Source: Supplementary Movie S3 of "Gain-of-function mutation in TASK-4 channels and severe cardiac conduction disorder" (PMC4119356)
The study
The authors found a heterozygous G88R variant in KCNK17, the gene for the two-pore-domain potassium channel TASK-4, and test its effects by expressing wild-type or G88R channels in frog oocytes and cultured cells.

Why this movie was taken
It belongs to a set of three movies of HL-1 cells, a spontaneously beating cardiomyocyte line: untransfected, transfected with wild-type TASK-4-EGFP, or transfected with G88R-TASK-4-EGFP. This one is most likely the G88R dish; the caption does not say, and the assignment is inferred from the order of the movies. Confluent cells were filmed in supplemented Claycomb medium about a day after transfection. Single greyscale bright-field view (40x phase objective); no fluorescence is shown, so transfected cells cannot be told apart. Exposure 70 ms per picture, 14 frames per second, 15 s in total. No scale bar.

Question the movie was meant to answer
Do the cells in this dish contract spontaneously, and if so how often and how regularly?

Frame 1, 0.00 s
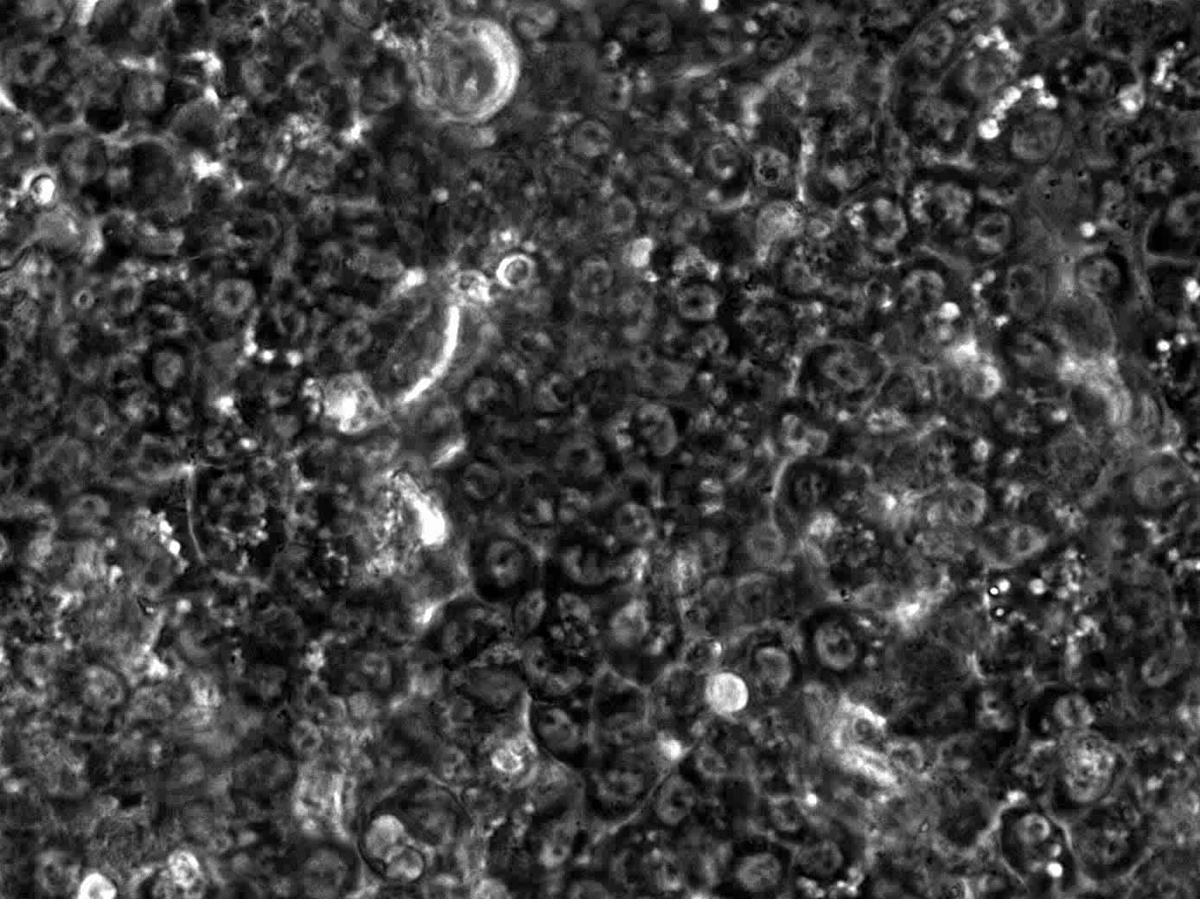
This is a confluent sheet of HL-1 cells, a mouse atrial cardiomyocyte line that keeps dividing yet can still beat. In cells like these, pacemaker and calcium currents slowly depolarise the membrane until an action potential fires. Calcium entry then triggers release from the sarcoplasmic reticulum, myofilaments shorten, and gap junctions pass the excitation to neighbours. TASK-4 adds a background potassium leak that pulls the membrane toward the potassium equilibrium potential. More leak should make threshold harder to reach, slowing or silencing beating, and the study's published conclusion is that G88R increases the current. The movie asks whether this dish, probably the G88R one, still contracts, and how regularly.

The cells are tightly packed, with oval nuclei and darker nucleoli throughout and only some borders distinct, so the contact needed for electrical and mechanical coupling is plausible. Contrast comes from refractive index, so transfected cells cannot be identified. Scattered phase-bright round bodies are probably rounded, dying or dividing cells and debris, and the bright granules clustered in places are probably vesicles or lipid droplets; some stress after transfection is possible. A single frame cannot distinguish rest from contraction. It serves as the positional reference: a beat should appear as a brief, reversible displacement of nuclei and granules shared by neighbouring cells.

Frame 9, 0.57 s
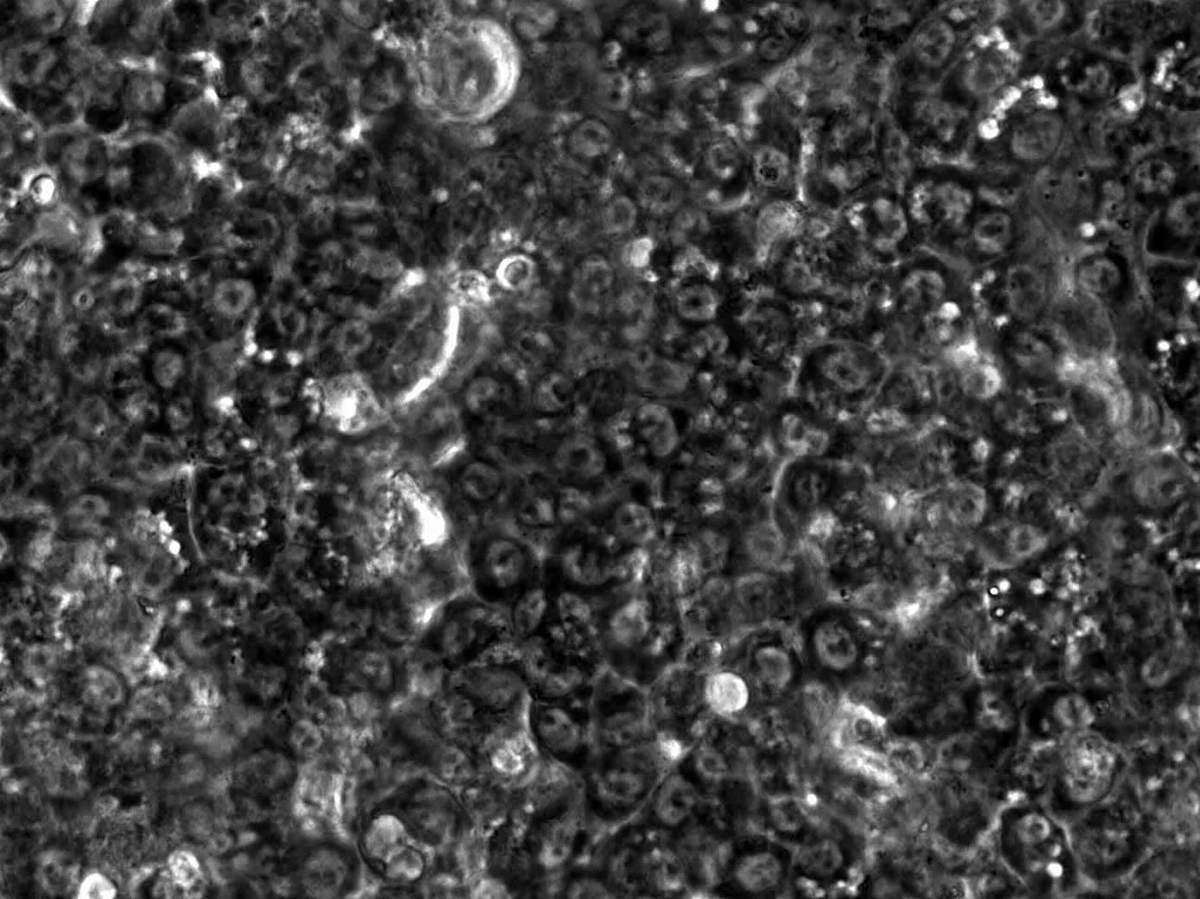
The sheet shows no contraction in this first half second. Nuclei, granule clusters and the few distinct cell borders keep their positions relative to one another, including around the granular cells left of centre, and there is no shared pull and return among neighbours. The faint differences in texture are no larger than frame-to-frame flicker.

A cardiomyocyte twitch usually lasts a few hundred milliseconds, so at 14 frames per second a beat strong enough to move the sheet should have spanned several pictures. The myofilaments are therefore probably relaxed, with the cells between action potentials or not firing at all. Extra potassium leak through G88R TASK-4 could hold the membrane below threshold, but 0.57 s may simply fall within an ordinary pause between beats. Electrical activity too weakly coupled to shortening would also go unseen here. Quiescence this brief cannot yet be taken as silencing.

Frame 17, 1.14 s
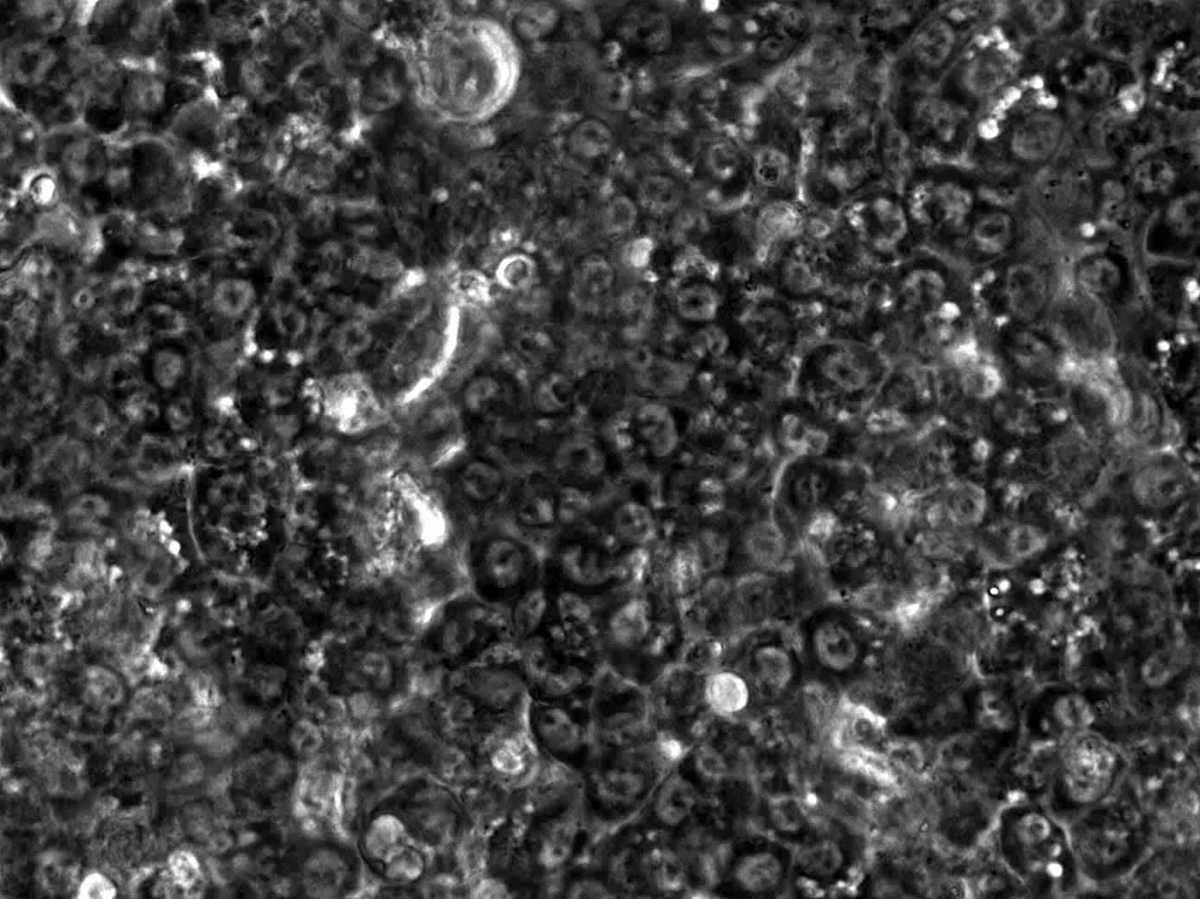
The sheet contracts once in this interval, a weak but shared twitch. At 0.64 s cells across the middle of the sheet begin to shorten, the pull is greatest at 0.71 s, and by 0.86 s they have almost recoiled. Bright granules right of centre and the granular cells left of centre are drawn toward each other, by only a few hundredths of a nuclear width at most, while cells in two outlying parts of the sheet hardly move. Pulls in opposite directions fit active shortening and not a stage shift.

A rise within about 0.1 s and recoil within about 0.2 s is what brief calcium release and reuptake in the sarcoplasmic reticulum would give. Because neighbours move together, excitation probably passes between them through gap junctions, although passive stretching could spread the movement too. At least some cells therefore still reach threshold, and any extra potassium leak has not silenced this dish. The cells rest again through 1.14 s, and one beat gives no rate.

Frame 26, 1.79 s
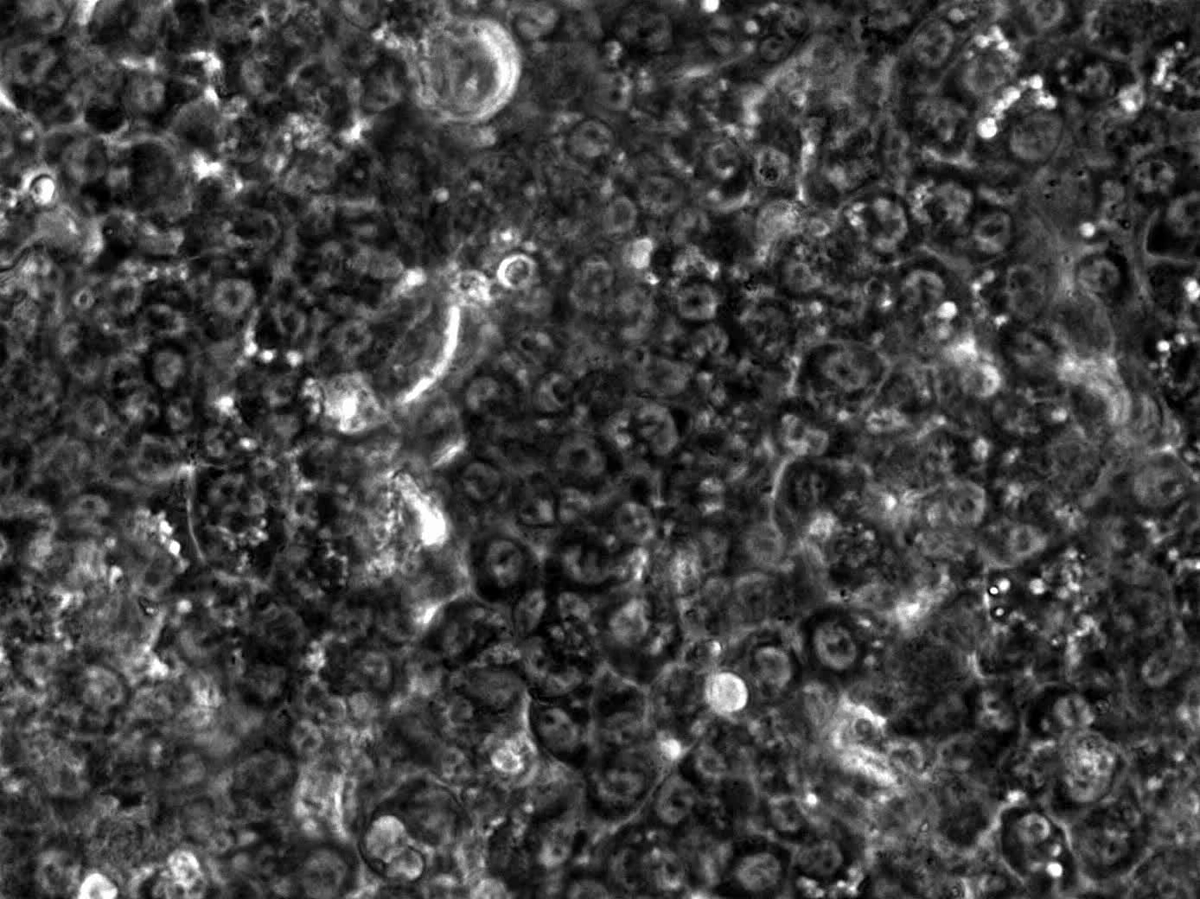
The HL-1 sheet rests until 1.71 s and then begins a second contraction. At 1.79 s, within one picture, granules right of centre and the granular cells left of centre have already been pulled toward the middle of the sheet, close to the full extent of the first twitch. The cells that stayed still in that beat stay still again, so the same part of the sheet is shortening.

The onset comes about 1.1 s after the previous one, at 0.64 s. In the pause between, the cells were presumably in diastole: calcium had been pumped back, and pacemaker and calcium currents were slowly bringing the membrane back to threshold. One interval suggests roughly 50 beats per minute but cannot show regularity. Recoil has not yet been seen. Added potassium leak would lengthen such a pause by opposing the slow depolarisation, but a culture that is naturally slow would look the same.

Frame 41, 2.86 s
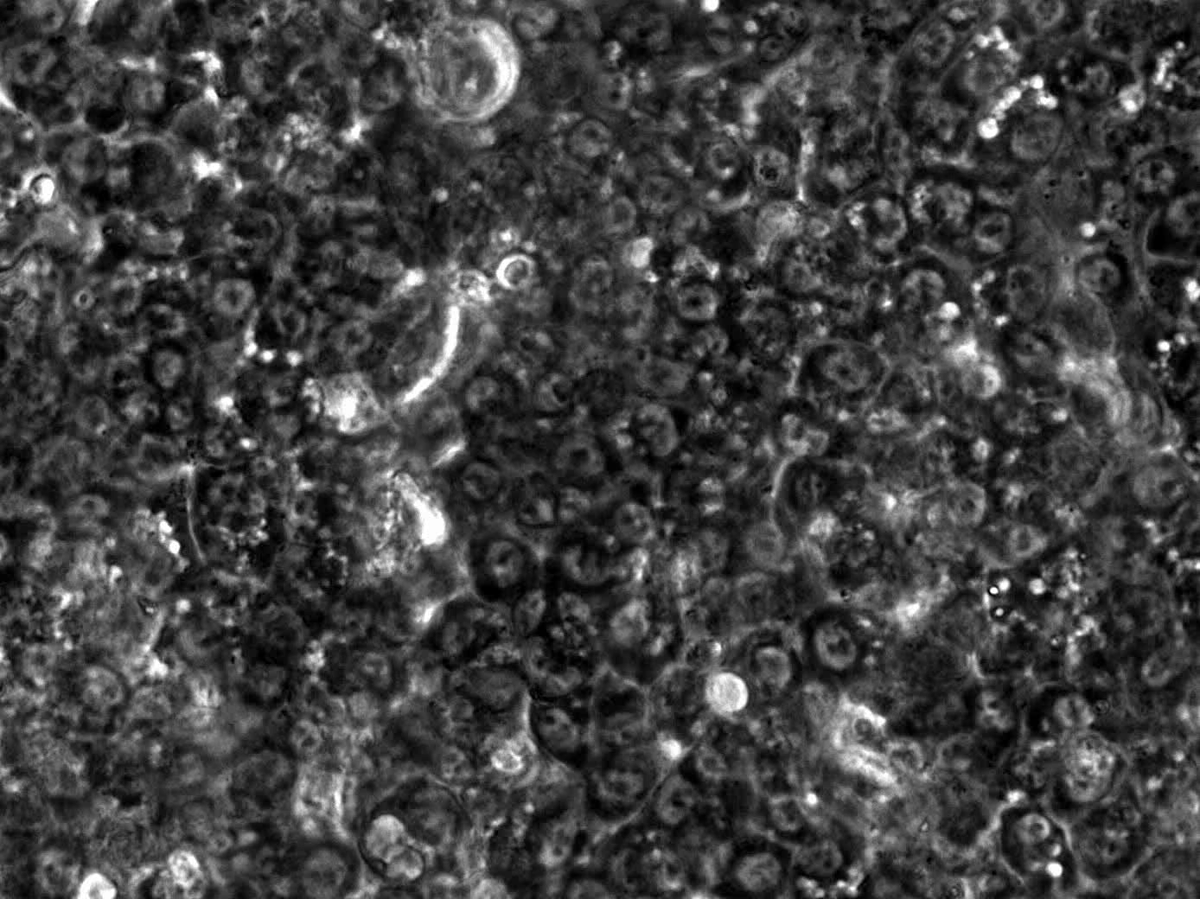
The second contraction peaks at about 1.86 s and relaxes, and the sheet is then at rest until the end of the interval. Granules and nuclei on both sides of the middle move back outward, three quarters of the way by 1.93 s and almost fully by 2.00 s, as calcium reuptake lets the myofilaments release. They hold their positions afterwards; at most a trace of renewed movement appears at 2.86 s.

The pattern of movement matches the first beat in place and direction, which makes a chance focus or stage change unlikely. The twitch is not confined to the group right of centre: more than half of the field is displaced, although by less than is easy to see by eye. The two peaks are about 1.13 s apart, or 53 beats per minute. The long rest between short twitches means that these cells spend most of each cycle in diastole, the phase in which a background potassium leak would act on the pace.

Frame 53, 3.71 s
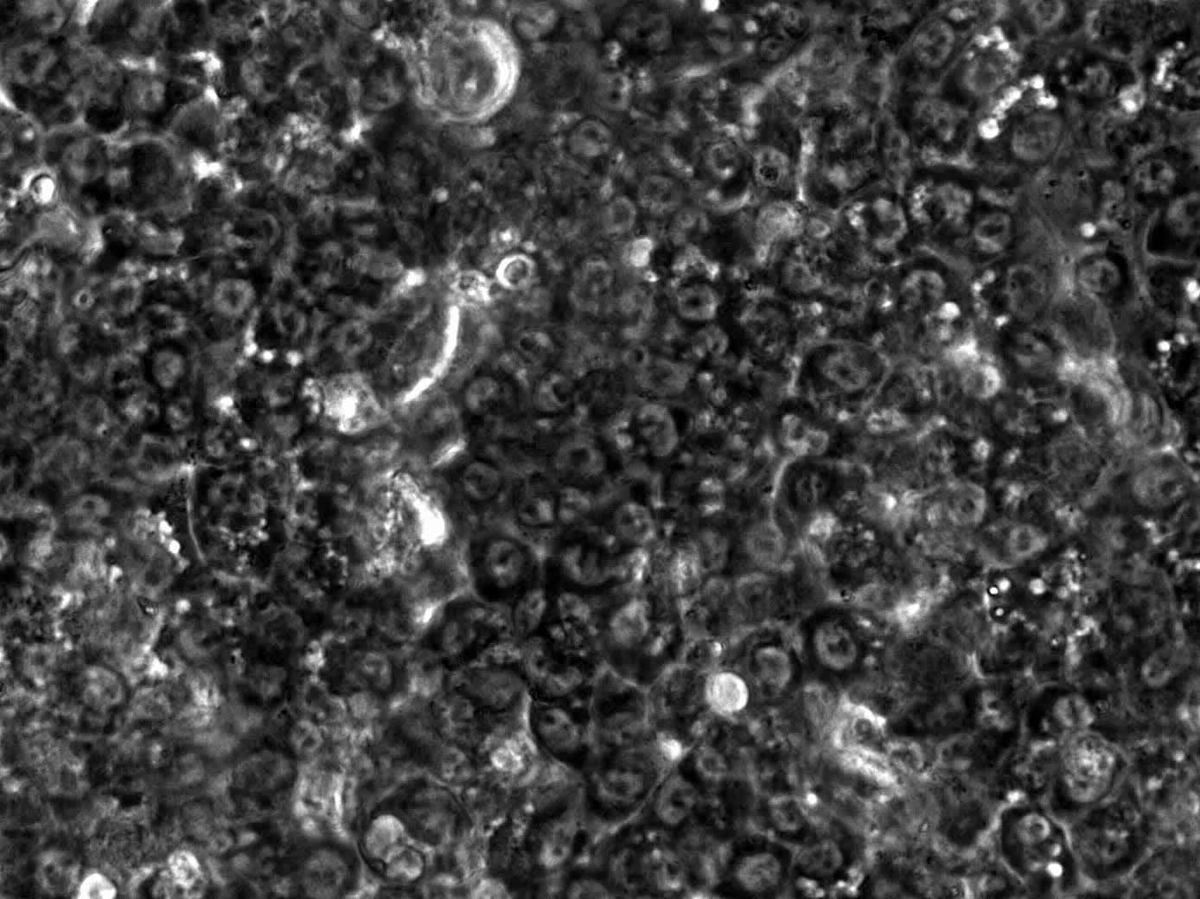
The sheet beats a third time just after 2.86 s. The pull is fullest at 2.93 s, still strong at 3.00 s, and nearly gone by 3.14 s, with the same convergence of cells toward the middle of the sheet as before. From then to 3.71 s nuclei, borders and granule clusters hold their places.

This beat follows the second by about 1.12 s, almost the same as the first interval of 1.13 s. Two equal intervals suggest that one stable pacemaker region sets the rhythm, with its pacemaker and calcium currents taking the same time to reach threshold in each cycle. The repeat also excludes a silenced dish. It does not show whether the pace is unusually slow, because extra potassium leak and weak native pacemaking would both give a steady, slow beat.

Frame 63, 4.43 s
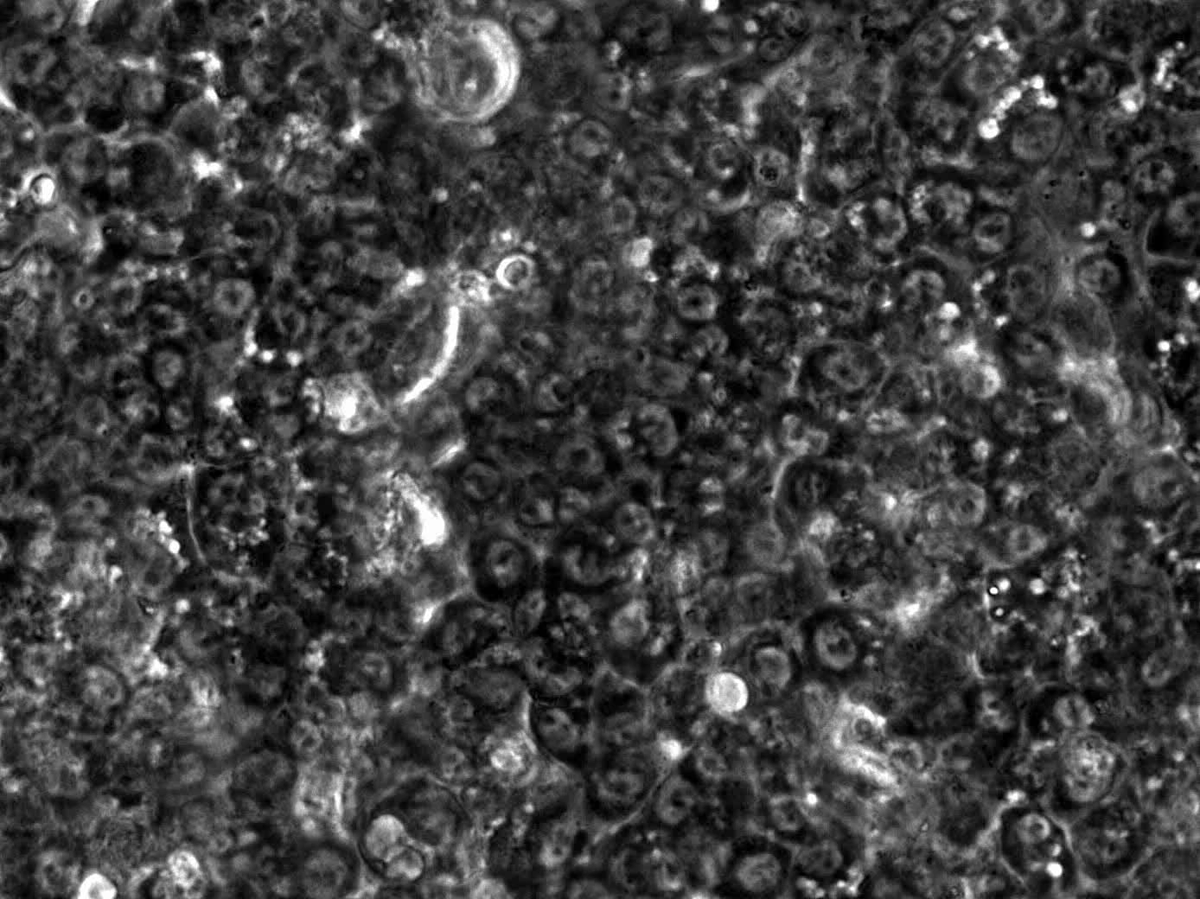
The cells contract a fourth time in the middle of this interval. Shortening starts at about 4.00 s, peaks at 4.07 s and has largely recoiled by 4.21 s. Granules right of centre, nuclei in the middle of the sheet and the granular cells left of centre again take part together, and the same outlying cells stay still.

The beat arrives 1.12 s after the third, so three successive intervals agree to within about 0.01 s. Such constancy is what a coupled sheet driven by one dominant pacemaker region gives, because gap junctions average out the differences between individual cells. It would not be expected from isolated cells firing on their own. The extent of shortening is also unchanged, so calcium loading of the sarcoplasmic reticulum probably recovers fully in each pause. The rate remains about 53 per minute; its cause is not shown.

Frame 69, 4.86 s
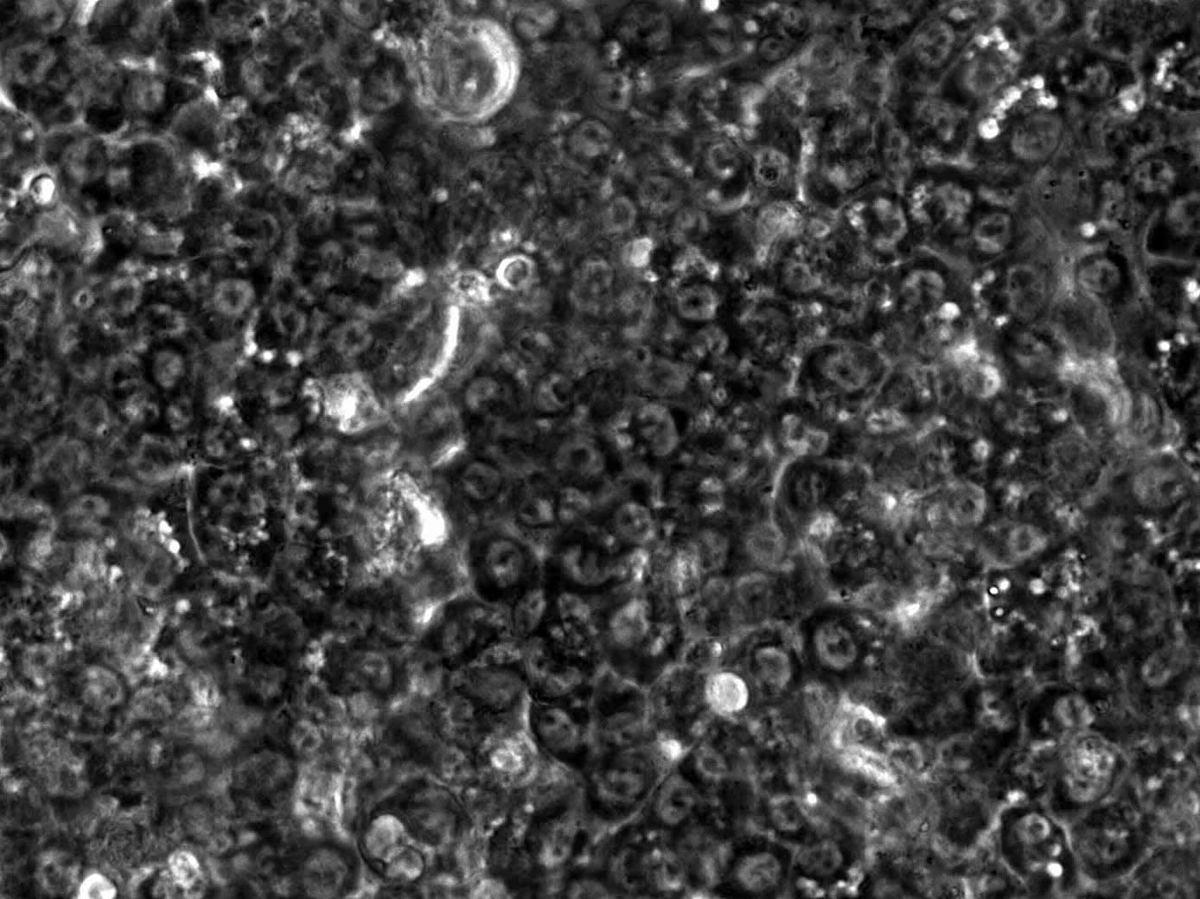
The HL-1 sheet rests from 4.43 to 4.86 s. In the middle of the sheet the packed nuclei, the bright curved cell edge and the granular cell beside it keep their spacing, and the cells right of centre are equally still.

This is the pause expected in the established rhythm. At about 1.1 s per cycle, the cells are less than 0.8 s past the beat at 4.07 s, and the next is due near 5.2 s. Cytosolic calcium has presumably fallen back to its resting level while the membrane drifts toward threshold. The stillness therefore says nothing new about silencing. It does show that the sheet makes no extra contractions between beats in this pause.

